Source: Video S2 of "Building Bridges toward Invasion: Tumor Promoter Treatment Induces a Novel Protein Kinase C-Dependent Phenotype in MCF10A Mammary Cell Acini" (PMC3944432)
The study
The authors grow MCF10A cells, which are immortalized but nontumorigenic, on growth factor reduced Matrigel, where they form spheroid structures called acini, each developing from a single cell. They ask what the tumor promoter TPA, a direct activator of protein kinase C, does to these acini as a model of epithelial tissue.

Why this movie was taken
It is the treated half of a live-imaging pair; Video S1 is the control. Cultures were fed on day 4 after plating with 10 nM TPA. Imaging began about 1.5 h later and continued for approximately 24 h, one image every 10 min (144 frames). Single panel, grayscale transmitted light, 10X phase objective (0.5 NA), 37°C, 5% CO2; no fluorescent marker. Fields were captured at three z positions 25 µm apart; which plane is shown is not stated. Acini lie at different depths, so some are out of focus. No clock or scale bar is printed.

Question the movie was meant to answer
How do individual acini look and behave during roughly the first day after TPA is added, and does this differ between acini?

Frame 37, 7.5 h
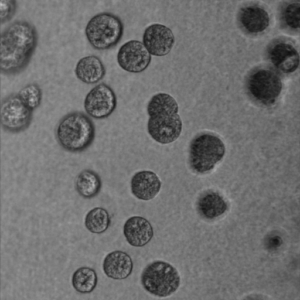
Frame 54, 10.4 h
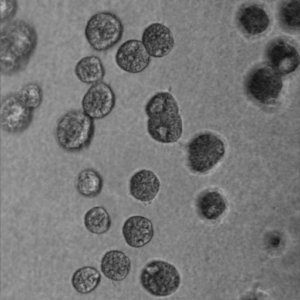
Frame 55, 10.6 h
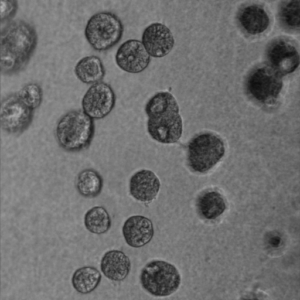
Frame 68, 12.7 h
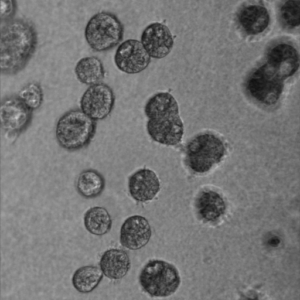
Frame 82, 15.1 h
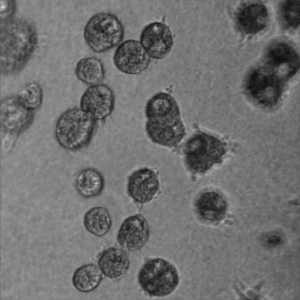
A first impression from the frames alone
Spikes appear on many separate acini within about three hours after a long quiet period. Seen: acini are largely smooth to about 9-10 h, then fringes appear on the acinus below the pair, the upper touching acinus, the darker acini and an object at the bottom edge between about 10 and 13 h. Established: TPA activates PKC within minutes. Inference: a shared slow step, such as gene expression, protease accumulation or loss of PKC after prolonged activation, could time the switch. Since phorbol esters can downregulate PKC over hours, the phenotype might reflect loss of an isoform rather than its activation. A shared culture or feeding clock is an alternative.

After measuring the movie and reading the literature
Acini grow spikes hours after TPA, as published
Balls of breast cells given the tumor promoter TPA stay mostly smooth for about nine hours and then most grow spikes one after another over many hours, a delay that the source paper already plots.

MCF10A acini given TPA stay largely smooth for about nine hours and then roughen. What cannot be tested here comes first: no washout, late inhibitor, translation block or isoform time course is available, so the cause of the lag is unknown.

I scored 20 treated objects by eye. Nine show clear first spikes in frames 50-75 (about 10-14 h), three more do so uncertainly, six are later or straddle the end, and two show no clear free spikes of their own. The first, at about 10 h, are the acinus below the pair, the bottom-edge object and the gap between the pair and the large dark acinus. The quiet period is not perfect: one acinus carries a small stub at frame 30 and one tapers toward a neighbour at 8-9 h. So the delay is real, but the onset is more spread than 'about three hours'.

Drift is about one pixel. Two sharp acini do not gain edge contrast at onset, so refocusing is not the cause there; deeper acini are less secure. An automatic texture measure rose in 16 of 16 treated acini but also in 7 of 11 controls, mostly from halos, focus or tracking, and is not used as proof.

In the control, 1 of 11 acini sends out a process at about 9 h, spikes at about 12 h and bridges to a neighbour that tapers toward it; the others lack clear free spikes. Protrusion can therefore occur without TPA, once in the same time window. One event does not establish a feeding clock.

The source paper already reports the finding. Text and Fig 4B give 3% of 104 treated acini with protrusions by 2 h, half between 10 and 11 h and all by 16 h, against 8% of 101 controls. Its gradual rise also argues against a sharp shared switch.

PKC inhibitor given before TPA prevents protrusions and alone does not cause them, in representative images. This supports a need for PKC activity and disfavours simple loss of PKC, without excluding activation-driven depletion or an isoform the inhibitor misses. Laminin is disrupted at bridges and large protrusions, but only at 23 h. Related MCF10A work shows EGF microspikes that are strong at 24 h and weak at 1 h, and lags that vary with basement-membrane maturity.

Verdict: a real, delayed and variable response, already plotted by the authors. Why it is delayed remains a question, not a finding.

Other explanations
1) Loss of a PKC isoform after prolonged TPA. For: phorbol esters can deplete PKC over hours (established knowledge). Against: pre-added bisindolylmaleimide prevents protrusions and alone does not cause them. This disfavours simple loss of inhibitor-sensitive activity, but not activation-driven depletion, or loss of an isoform the inhibitor misses (the paper lists theta and eta as expressed and not among those it inhibits). No isoform time course. About 10%.
2) Feeding or culture clock. For: 1 of 11 control acini extends a process at frames 45-46 (about 9 h) and spikes at 62-66 (about 12 h). Against: the paper's 101 controls rise only slowly to 8% by 16 h; one event is no clock, and this control acinus also had a pointed edge at frame 1. Sole cause under 5%; feeding or growth timing when TPA-treated acini can protrude, 5-10%.
3) Focus or z drift. No gain in edge contrast in 2 of 2 sharp acini tested; under 5% for those. Deep acini and the bottom-edge object may be mistimed by focus.
4) Contact or neighbour spread. Several spiking acini touch nothing at onset, and the paper says protrusions point all ways. But some here taper toward neighbours first, so it may contribute. Under 10% as main timer; not measured.
5) Growth until acini press on the matrix. Controls visibly enlarge and mostly stay smooth; size at onset not measured. Low.

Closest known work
Nearest: PMC3944432 (source, opened) reports and plots the same delay from the same imaging series; left as new: only the per-acinus spread in this one field, which is detail. PMC8394122 (opened in passages): MCF10A acini make actin microspikes, strongly raised at 24 h of EGF; at 1 h no change in highly developed and 1.8-fold in low developed basement-membrane acini; differs in stimulus (EGF, stiff substrate) and has no TPA. PMC8070162 (opened in passages): MCF10A acini begin mechanical activity at mean 5.7 h (low) or 15.8 h (high basement membrane) after seeding; marimastat delays transmigration, but spikes pierce without MMP activity; differs in trigger and readout. PMC9563482 (opening only): MRTF-A and stiffness in MCF10A protrusions. PMC2685374 (opening only): phorbol ester/PKC disrupts junctions in a pancreatic monolayer.

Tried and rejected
Automatic segmentation lost pale control acini. The ring-texture metric was rejected as a stand-alone test because 7 of 11 controls crossed its threshold (four traced to halo, focus or tracking in a check, C1 and C2 real protrusion or bridge, C4 unexplained). Drift and refocusing rejected as cause for the two sharp acini tested. Control details that go the other way: a small static tag on one acinus at about frames 45-100 (C8) and a nub on C2 at frame 20, not counted as spikes. Seven literature searches returned no test of the TPA lag in acini; weak evidence of absence.

